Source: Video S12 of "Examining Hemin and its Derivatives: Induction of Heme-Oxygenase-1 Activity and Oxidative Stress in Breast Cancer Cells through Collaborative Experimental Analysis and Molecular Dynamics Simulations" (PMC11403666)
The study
The authors treat MDA-MB-231 human triple-negative breast cancer cells with hemin, a hemin-tyrosine conjugate or a hemin-styrene conjugate, and test cell migration, heme oxygenase-1, apoptosis markers, mitochondrial function and intracellular reactive oxygen species (ROS).

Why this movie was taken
It is one of a set comparing ROS in cells given each compound at 2, 4 or 8 µM, with untreated labelled and unlabelled controls. By file order this is 8 µM hemin. Cells were loaded with 25 µM DCF-DA for 45 min, washed, then given compound in medium without serum or phenol red. Green is DCF fluorescence, the readout for intracellular ROS; the grey cell image appears to be transmitted light. Single panel, Incucyte S3, one image per hour for 24 h; printed clock 0d 0h 0m to 1d 0h 0m. Field 0.75 x 0.75 mm; scale bar 400 µm.

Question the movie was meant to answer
Does the green DCF signal in these cells change over 24 h of treatment, and if so how and when?

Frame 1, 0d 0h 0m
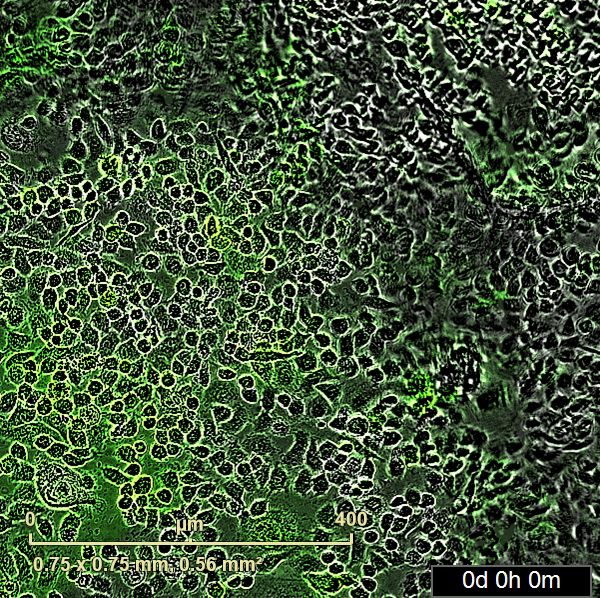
These are MDA-MB-231 cells, a mesenchymal-like breast cancer line, carrying a probe for oxidant chemistry. Intracellular esterases strip the acetates from DCF-DA, and the trapped product becomes fluorescent DCF when oxidised. Hemin can drive this in several ways: its iron can catalyse radical formation, and heme can also oxidise the probe directly, peroxidase-style. Cells normally counter with antioxidants and heme oxygenase-1, which degrades heme to biliverdin, carbon monoxide and iron. Without serum, little albumin or hemopexin is present to bind hemin, so cells probably meet more of it in free form. The movie asks whether their DCF signal changes over 24 h.

At the start the cells form a crowded layer. Many are rounded, mixed with spindle-shaped and a few broad, flattened cells; rounding could reflect crowding, handling, weak adhesion or early stress, and one frame cannot separate these. DCF is already present but uneven, with a few strongly labelled cells and clusters among many dim ones. This baseline probably includes oxidation during loading, so it cannot be credited to hemin. Diffuse signal also lies between cells, perhaps leaked dye or background, and part of the layer is out of focus, so regional differences are not a reliable map of ROS.

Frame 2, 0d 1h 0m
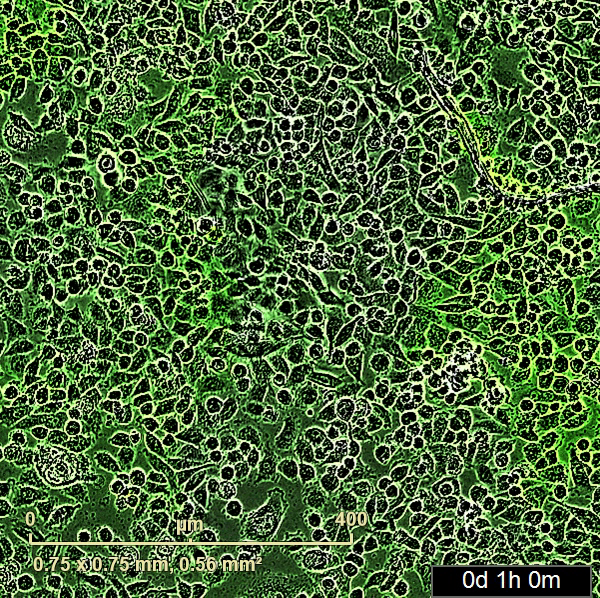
The layer brightens over the first hour, but most of this cannot yet be read as oxidation inside the cells. Displayed DCF signal rises by more than half across the field, and the rise is uneven: the cells toward the right, nearly dark at the start, now sit in a strong haze, while the lower left dims slightly. The layer also comes into sharper focus, which by itself can reveal signal. The study's two untreated movies (identified by file order, one of them without dye) brighten in the same hour as they come into focus, so neither hemin nor DCF is needed for such a change. The haze fills the gaps between cells as well as the cells themselves, so leaked or extracellularly oxidised DCF and background could all add to it, as could a real rise in intracellular ROS.

Several of the strongly labelled cells and the bright cluster beside the granular clump have lost most of their signal. They may have leaked dye, or loosely attached cells may have moved away. Rounded and spindle-shaped cells still form a crowded layer with no widespread detachment, so this hour shows no clear toxicity, and a hemin-specific oxidant burst is not established.

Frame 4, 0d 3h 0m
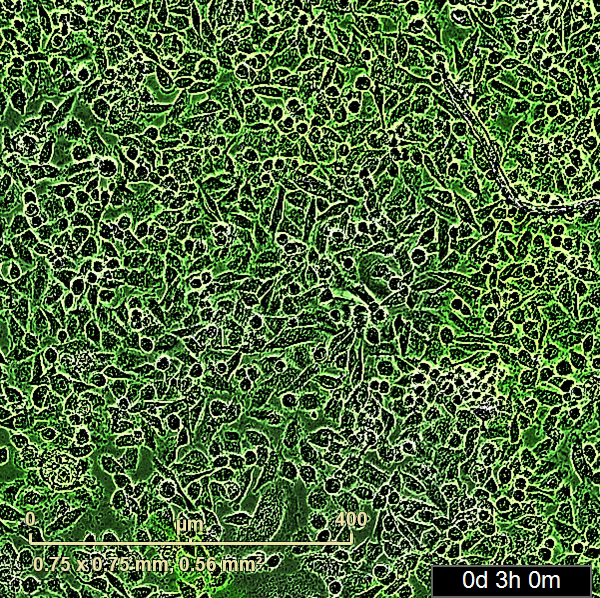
The cells are spreading and polarising, while DCF signal evens out across the layer instead of surging. Between 1 h and 3 h many rounded cells become angular or spindle-shaped, most clearly in the centre, and the layer stays crowded. That takes working actin, adhesions and energy supply, so much of the starting roundness was probably reversible, perhaps from the wash and medium change, and not early death. Some cells remain rounded.

DCF rises modestly among the previously dim central cells, while the strong patches at the upper left and beside the fibre fade, the latter stepwise. The right side remains brighter, and a small patch appears at the lower edge. Signal still fills cell-free gaps, so leaked DCF mixing through the medium explains this levelling more simply than neighbouring cells switching ROS on and off. Mild oxidation inside the central cells remains possible, but flatter cells and changing focus also alter apparent brightness. No layer-wide oxidant burst is evident.

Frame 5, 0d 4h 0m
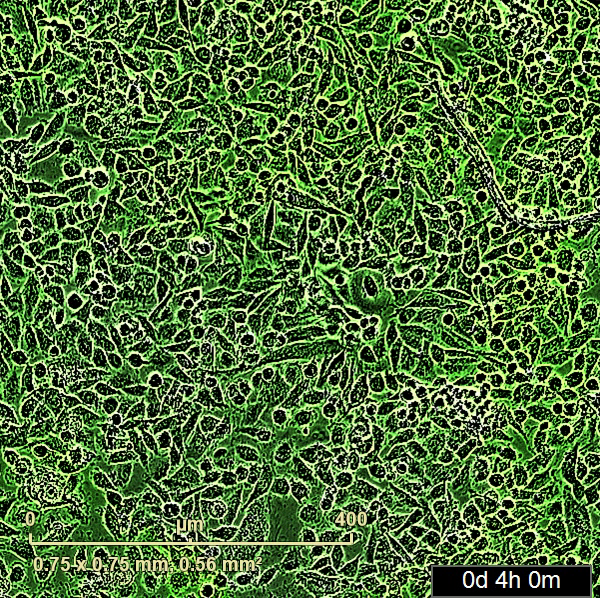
The cells keep rearranging as a living, adherent layer, with no oxidant burst in the DCF readout. Spindle-shaped cells near the centre shift against their neighbours. The whole imaged field also moves by about 20 µm in this hour, so altered gaps at its edges are weaker evidence of movement. The rearrangement looks like ordinary remodelling by a motile mesenchymal-like line, which needs actin turnover and working adhesions. Rounded cells persist singly and in small groups. Some could be dividing, loosely attached or stressed, but no wave of blebbing or detachment appears.

Displayed DCF signal is about a tenth higher than at 3 h, mostly through the upper, central and right parts of the layer, while the left changes little and the small patch at the lower edge persists. One hourly step of this size is only just outside the scatter in the untreated movies, so it could be the start of a slow rise or just variation. Signal still fills the cell-free gaps, so leaked or extracellularly oxidised dye fits at least as well as rising intracellular ROS. Antioxidants and heme oxygenase-1 may be limiting oxidation, but this movie does not measure either.

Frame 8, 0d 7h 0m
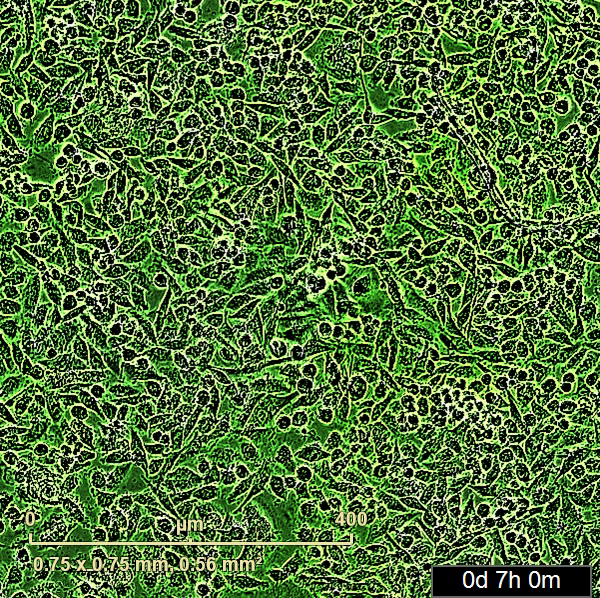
The cells keep migrating and reshaping within a crowded layer, while DCF signal creeps upward and evens out. Beside the upper end of the fibre, neighbours pull apart: one gap is clear by 6 h, and two lie there at 7 h, bordered by elongated cells with thin processes. Other gaps persist or change outline, so this looks like local rearrangement, probably by protrusion and contraction, and not general retraction. The broad, flattened cell near the centre stays spread, although more rounded cells now cluster beside it. Those could be dividing, loosely attached or stressed; without a death marker, the movie cannot say.

DCF on the right holds or broadens through 5 h, then its bright patch fades, leaving that side close to the rest by 7 h. Oxidised DCF does not readily revert, so the fading does not show ROS being cleared; leakage, mixing and photobleaching are likelier. Over the same hours the central and lower-central cells brighten, and by 7 h the whole layer displays about a quarter more signal than at 1 h. The untreated movies stay near their 1 h level, so a slow oxidation linked to hemin is becoming plausible. Cell-free gaps brighten too, so its site is not settled.

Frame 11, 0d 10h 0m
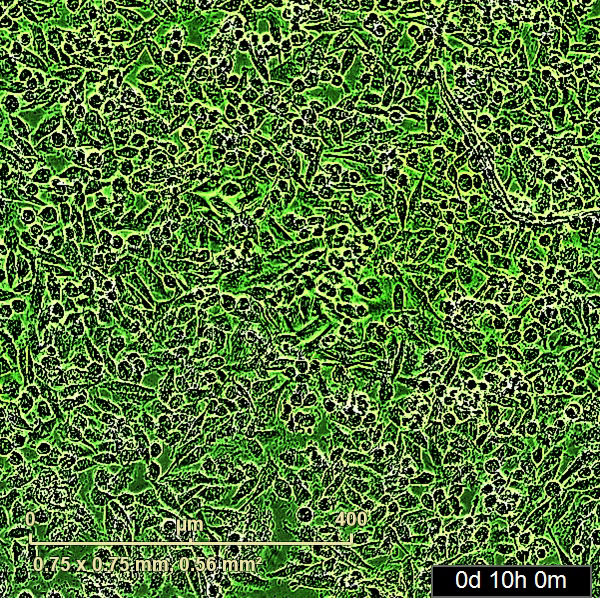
The cells now carry clearly more DCF signal than in the first hours, while they stay motile enough to refill gaps they had opened. Beside the upper end of the fibre, the two gaps become one rounded opening by 8 h, then shrink as elongated cells extend into the space; only a small remnant is left at 10 h. The large gap at the left edge also narrows sharply between 8 and 9 h. This reversal supports local rearrangement over progressive retraction. Around the broad central cell, neighbours look thick-edged and blurred, most strongly at 9 h, probably because crowded cells ride above the focal plane.

Displayed DCF rises by about an eighth from 7 h and now stands about 40% above its 1 h level, while the untreated movies have stayed flat. The gain is largest through the centre and upper layer and smaller in the lower layer. Defocus may exaggerate it at the centre, but the upper corners brighten too where cells are sharp, so focus cannot explain it all. A gradual oxidation of the probe linked to hemin is likely. The gaps brighten as well, so part of it may occur outside cells, or signal may spread from cells out of the focal plane. There is still no abrupt burst, and no wave of detachment that would point to lethal hemin stress.

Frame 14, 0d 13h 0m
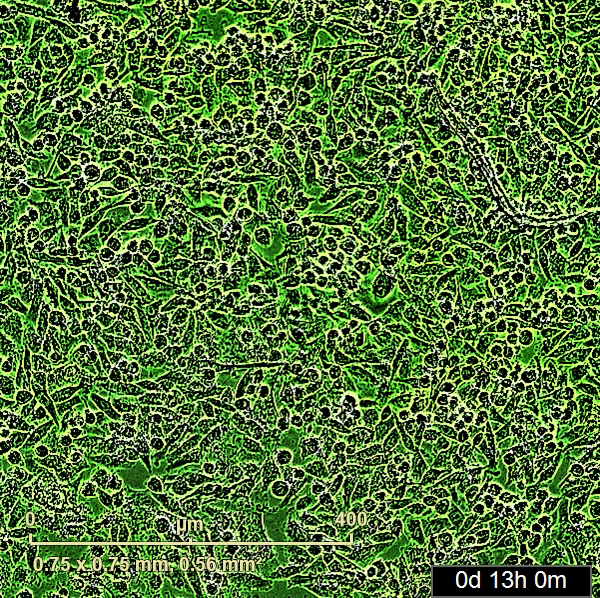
The cells stay adherent and keep exchanging neighbours, but more of them look rounded through the upper centre by 13 h, some in tight clusters among the spindle-shaped cells. Untreated cells in the same study also form groups of rounded cells by 13 h, so crowding, lack of serum or division could explain it without hemin. Sharper focus also makes rounded cells easier to see. Small gaps open at the top and near the centre while others close. The broad central cell shows a rounded body beside a smooth, thin margin at 11 to 12 h, probably its spread lamella; this margin changes outline at 13 h but the cell remains spread.

DCF stops climbing and holds close to its 10 h level. The centre softens a little as the thick-edged cells come back into focus, so defocus had probably added to its brightness, yet the field as a whole keeps its gain, about 40% above 1 h. The untreated movies remain within about a tenth of their 1 h level. The plateau could mean that the probe is used up, that leakage balances new oxidation, or that oxidation has slowed; DCF alone cannot tell these apart.

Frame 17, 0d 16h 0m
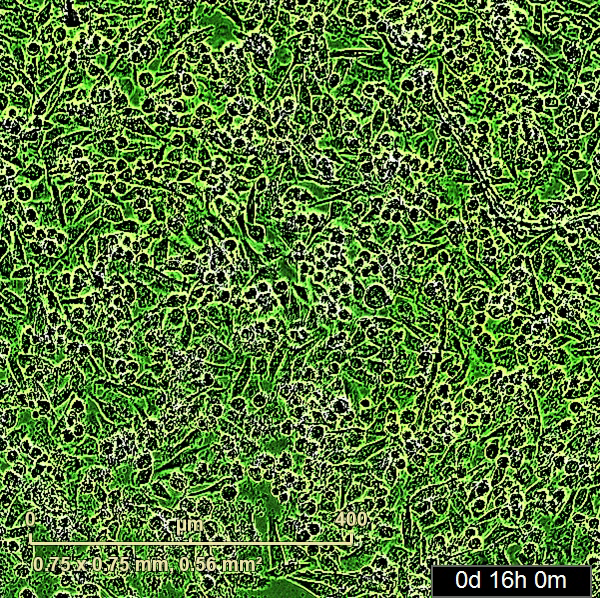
The layer stays motile and adherent, but rounding is now more widespread, with tight groups of rounded cells through the centre and right by 16 h. The broad central cell still carries a smooth lamella at 14 h and has a wide crescent of it at 15 h, then is a large, compact sphere at 16 h. The sphere is about 33 µm across, roughly twice the width of its rounded neighbours, so this may be a giant, perhaps polyploid cell. Such abrupt rounding could be entry into mitosis or stress-driven loss of adhesion; whether it divides, respreads or stays round would help separate these. Nearby, another rounded cell appears to become elongated, and the lower-left gap largely closes while one near the lower edge widens, so cells still exchange shapes in both directions.

DCF stays level at its raised plateau. The left side and the lower right gain slightly while the centre eases back, all within hourly variation. The increased rounding therefore comes without a further rise in DCF, and hemin toxicity remains unproven.

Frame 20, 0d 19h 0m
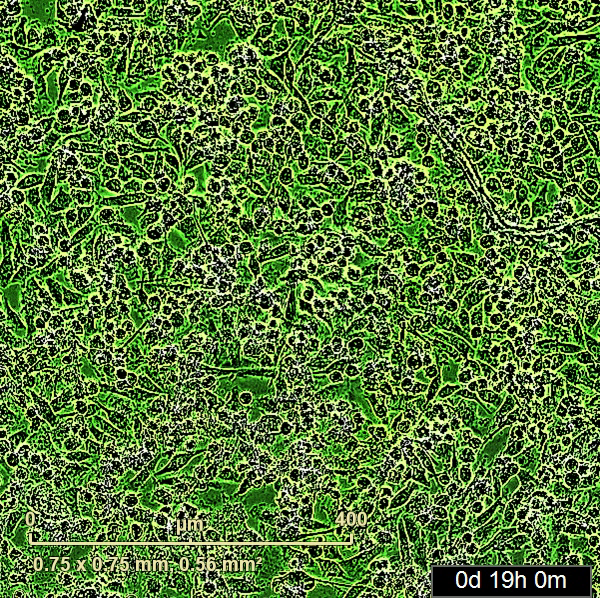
The layer is loosening into clusters: cells gather into tight rounded groups, especially in the upper left-centre and along the right, while more cell-free gaps open between them. Gaps still turn over, and a wide central one present at 18 h is partly refilled by 19 h. Others persist, including one at the lower right from 17 h and one below the centre from 18 h. Many spindle-shaped cells remain stretched between clusters, so adhesion and contractility still work in much of the layer. Rounded clusters also form in untreated wells by 19 h, so they do not by themselves point to hemin. Serum lack and crowding are shared causes; hemin could add to them.

The large sphere seen at 16 h cannot be identified at 17 h, when several small rounded cells lie about where it stood. It may have divided into them, or it may have respread or floated away while neighbours moved in, so its rounding remains unexplained.

DCF neither rises nor falls clearly with this loosening: the layer keeps its raised plateau, with only small regional changes. Dye loss, bleaching and new oxidation may roughly balance, and signal in the gaps could mask a small intracellular change.

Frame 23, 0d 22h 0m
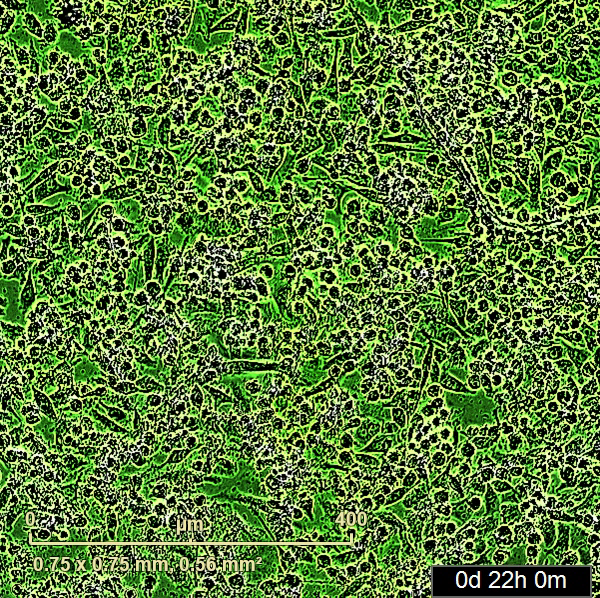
The layer keeps two behaviours going at once: more cells round up and cluster, while spindle-shaped cells still move and stretch between them. Beside the fibre, a gap open at 20 h narrows by 21 h and is filled by 22 h, with taut, elongated cells now lying nearby. Just below the adjacent granular cluster, another space lengthens at 21 h and is crossed by thin, straight processes at 22 h. These could be new protrusions or retraction fibres left by withdrawing cells; either way, adhesions there still bear tension.

The lower-right gap shifts and widens, and the one below the centre persists, whereas the space under the long central spindle shrinks. So the loosening seen at 19 h is patchy and partly reversible, not a steady collapse. Serum lack, crowding and hemin stress all remain possible causes.

DCF stays level on its raised plateau, with signal still in the gaps. Continued rounding without a matching rise gives no evidence of a late oxidant burst, though signal from outside the cells could hide a modest one.

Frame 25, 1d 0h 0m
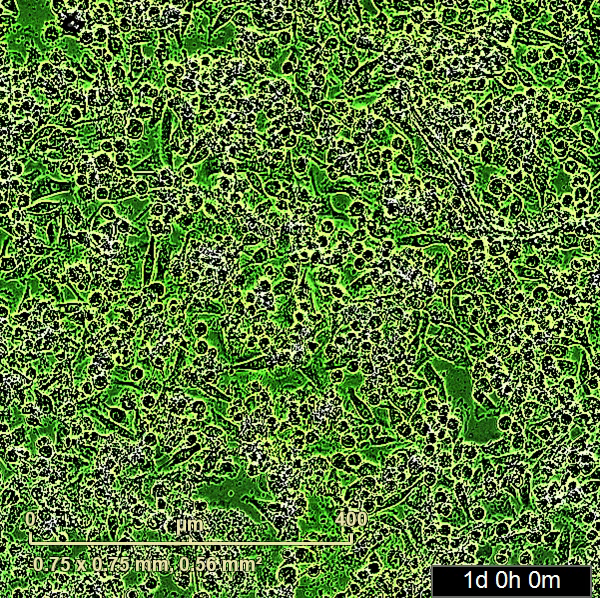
The layer ends the day still crowded and mostly attached, with cells closing some spaces as they open others. Below the granular cluster, the straight processes seen at 22 h are gone by 23 h, and an elongated cell lies across much of that space by 24 h. Cells there can still move and adhere, though the identity of those processes remains open. At the lower right, a gap roughly doubles into a long opening at 23 h, then cells pinch it in the middle by 24 h. The left-edge gap largely fills while one widens at the upper left. Many cells remain rounded, as they do in the untreated movies at this time, so rounding alone does not show a hemin effect, and death cannot be scored.

DCF stays level and still fills the gaps. It ends nearly 50% above its 1 h level, after a gradual rise that was largely complete by 10 h, whereas the untreated movies end within a tenth of theirs. Hemin therefore probably drove a slow net oxidation of the probe. Whether that happened inside the cells, and whether ROS caused it or hemin oxidised the probe directly, this readout cannot say.

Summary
MDA-MB-231 cells trap DCF-DA, which fluoresces as DCF once oxidised. Hemin can promote that oxidation through its iron or its peroxidase-like chemistry, while antioxidants and heme oxygenase-1 oppose it; the movie measures none of these directly. At 0 h many cells are rounded and DCF is patchy and low, partly because the layer is out of focus. By 3 to 4 h many cells have spread into spindles, so actin and adhesions were working. From 1 h to 10 h DCF climbs gradually by about 40% and becomes even across cells and cell-free gaps alike, then holds a plateau to 24 h. From about 13 h more cells round up, and by 19 h tight clusters and gaps are common; cell-free area grows two- to threefold between 16 and 24 h but stays a few percent of the field at most. Spindle-shaped cells still refill some gaps, so the loosening is patchy and partly reversible. At 24 h the layer remains crowded, without mass detachment.

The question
Yes. After the first hour, when improving focus alone brightens even the untreated movies, displayed DCF rises slowly: about a quarter above its 1 h level by 7 h, 40% by 10 h and nearly 50% by 24 h, with little added after 10 h. The two movies that by file order are the untreated controls, one labelled and one unlabelled, stay within about 15% of their 1 h level throughout. The two that by file order are 2 and 4 µM hemin also climb, by about 65 to 80%, as does the one labelled 8 µM hemin-styrene. So the rise probably comes with the compound, but this display shows no increase with hemin dose, and equal scaling between wells is assumed.

The movie cannot say that intracellular ROS is the cause. Cell-free gaps brighten at least as much as cells. In hepatocyte lines DCF crosses membranes and about half is lost within 20 minutes (PMC8147027), and heme proteins oxidise the probe while hydrogen peroxide alone does so only slowly (PMC13467128). The plateau may be probe exhaustion or a balance of oxidation with loss, not constant ROS. A cell-free well with probe and hemin, and a hydrogen peroxide biosensor inside the cells, would separate these.

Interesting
Cells spread by 4 h, then many round up and form granular-looking clusters by 19 to 24 h. Untreated cells do the same, so crowding, serum lack or division can account for it without hemin. Gaps differ: they shrink overall in the untreated wells but grow late in this one, as they do under 8 µM hemin-styrene. That could be a mild loss of adhesion, but the untreated wells began sparser; matched seeding with Annexin V and a membrane-impermeant DNA dye would test it.

One broad central cell keeps a lamella until 15 h, appears as a sphere about 33 µm across at 16 h, and at 17 h several small rounded cells lie about where it stood. A giant, perhaps polyploid cell dividing into several daughters is possible, as is detachment with neighbours moving in; my confidence in either is low. A histone reporter imaged every few minutes would show which.

The fibre's upper part shifts and its curve changes between 10 and 24 h. Cells may be pulling or pushing it, which would mean sustained traction. Confidence is low to moderate, since fluid motion could also move it. Frequent imaging with myosin inhibition, or traction-force microscopy, would test this.

